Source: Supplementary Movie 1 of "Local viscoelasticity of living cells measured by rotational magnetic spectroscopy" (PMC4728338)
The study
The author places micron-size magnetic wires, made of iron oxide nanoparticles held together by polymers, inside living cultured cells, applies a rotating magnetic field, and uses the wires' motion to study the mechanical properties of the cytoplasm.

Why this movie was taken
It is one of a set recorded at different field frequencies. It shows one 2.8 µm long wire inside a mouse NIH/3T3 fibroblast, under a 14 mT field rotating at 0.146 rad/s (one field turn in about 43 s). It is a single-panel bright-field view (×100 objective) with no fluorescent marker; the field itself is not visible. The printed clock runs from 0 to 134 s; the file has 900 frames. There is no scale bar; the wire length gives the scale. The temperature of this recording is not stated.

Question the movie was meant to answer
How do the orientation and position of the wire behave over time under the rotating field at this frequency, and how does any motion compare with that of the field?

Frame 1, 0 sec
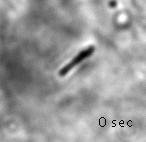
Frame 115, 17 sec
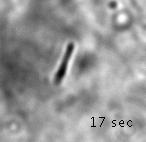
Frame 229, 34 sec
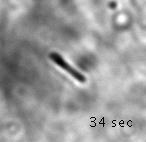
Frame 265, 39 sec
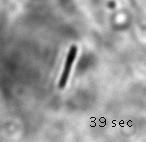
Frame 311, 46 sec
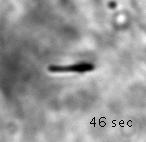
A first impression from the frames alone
The same stretch of cytoplasm gives way faster on each visit by the thicker end, but not on visits by the thinner end. Seen in frames (read by eye from the contact sheets, about ±1°/s): with the thicker end over the dark-body side, the wire crosses this sector at about 6.7°/s (frames 1-52), 9.8 (283-308), 11.5 (565-591) and 13.4 (847-873), rising every turn, while the field runs at 8.4. With the thinner end there, the rate stays near 7.2 (154-180), 7.8 (437-462) and 7.0 (693-719). Established: for a wire magnetised only by the field, torque is unchanged when the ends are swapped, so an elliptical field or a single fixed axis of the cytoplasm should treat both half-turns alike. Inference: the thicker end may plough and progressively loosen a path that recovers incompletely within 43 s (local thixotropy or crosslink loss), while the thinner end takes a different path or depth. Alternatives are a small permanent moment combined with a static field, the wire's centre moving away from the dark body, or the wire's slow gain on the stated field. The notes compare the thinner-end visits but do not separate the two ends or report this trend.

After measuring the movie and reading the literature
Wire speeds up in one sector, cause unproven
A magnetic wire turning inside one cell crossed one small sector faster on each of four visits by its thicker end, but the pattern breaks if the sector is moved by 20 degrees and the wire's position and lag differed each time, so it does not show that the wire was loosening a path.

What cannot be tested comes first: neither more turns, a field pause, reversed rotation, nor this wire in a simple fluid is available, and the field phase is not recorded. The cause is therefore untested, and everything below concerns one wire in one cell.

A 2.8 µm magnetic wire turns inside a fibroblast under a field that rotates almost as fast as the wire can follow. The first reader saw it go faster on each turn when its thicker end swung over a dark body, but not with the thinner end there, and proposed a loosened path.

The numbers are real. Frame-by-frame tracking gives 6.9, 9.6, 11.3 and 14.3°/s on four of four thick-end visits and 6.5, 7.8 and 6.9 on three thin-end visits, with noise of about 0.1-0.3°/s.

The pattern is narrow. Of five overlapping windows with four thick-end visits, two rise every time and three do not; at +20 to -20° the thinner end is uneven too, 5.7, 9.8, 5.9. Chance tests point both ways. In the exact window, such a rise is rare: 2.5% of phase-randomised traces and 0.4-0.6% of simulated memory-free wires. A looser monotonic change somewhere in the trace is common: 92% and 61-86%.

The visits were not alike. The wire's centre moved, and it mostly passed the body on opposite sides for the two ends. It entered lagging by 40, 49, 55 and 63°, in the order of the rates, but that rule fails in 5 of 18 sectors, and one thin-end visit at 75° lag ran at only 7.8°/s. Lag is a confound, not a full explanation. The fastest visit followed a stall and release at 119 s and a refocus.

In Movie 2, repeated sweeps by the same end did not significantly speed up in four of four overlapping sector choices, although one leaned upward (p=0.14). Movies 2 and 3 cannot test the end-by-end claim.

The apparent gain on the field is most simply a printed clock about 4% fast: corrected, the mean rate equals the stated field and angles agree with Fig 3a. That figure plots what appears to be this trace, described only as synchronous rotation. No other figure or supplement opened, and no paper found, separates the ends.

Inferred: irregular near-critical rotation with changing position and lag, in a window chosen after looking (about 70%). Loosening by the thicker end stays possible (about 10%).

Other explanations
1. Progressive loosening by the thick end (finding's reading), about 10%. For: rise in 4 of 4 visits; rare in the exact window under both nulls. Against: not monotonic in 3 of 5 four-visit windows; no significant rise in 4 of 4 Movie 2 tests, though one leans that way; visits do not share a path.
2. Slow one-way change of local resistance or wire position, unrelated to which end is thicker, about 15%. For: centre at y,x 60,75 on visit 0 and 66,74 on visit 6; axis passes the body at +3 to +12 px on thick-end visits, -13 to +5 px on thin-end visits. Against: rate does not order with distance to the body (10.0, 9.3, 14.4, 8.5 px). Body positions are interpolated, and extrapolated for visit 0.
3. Fixed 180° axis or elliptical field: even terms explain 20% of rate variance, odd terms (permanent moment with static field) 8%; neither gives a trend over visits. About 3% together.
4. Gain on the field: about 4% clock error, cannot give a twofold change. About 2%.
5. Tracking noise: at most about 0.3°/s; excluded.

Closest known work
Nearest opened: PMC4728338, the source; same recording and angle trace, read as synchronous rotation. What is left as new is only the split by end and by turn, one wire, four visits. PMC13733821 (opened, passages): same method in MDCK monolayers; requires only one to two turns in the synchronous regime, no progressive change in the passages read. PMC11572716 (opened, passages): intracellular magnetic tweezers; says plasticity is not excluded, citing Bonakdar 2016 (not opened). PMC4753417 (abstract only): Brownian torque smears the synchronous/asynchronous transition of rotating particles. The ten searches used found no report of end-dependent progressive speeding.

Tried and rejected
Tracking noise. Repeated or spliced frames: printed clock even; the one large image change, frame 775, is a focus change with a continuous angle. Misidentified ends. Elliptical field or permanent moment. Lag alone (fails in 5 of 18 sectors and for much of the allowed phase range). A check: first version of the simulation, started just inside the window so nearly no run had four visits; its zeros are invalid and replaced by a check. Phase-randomised null ignores field locking; simulation null depends on an assumed mobility noise (six settings; median lag spans 39-51° and rate variation 0.22-0.30, slightly below the observed 56° and 0.31). Entry lag and rate are not fully independent.

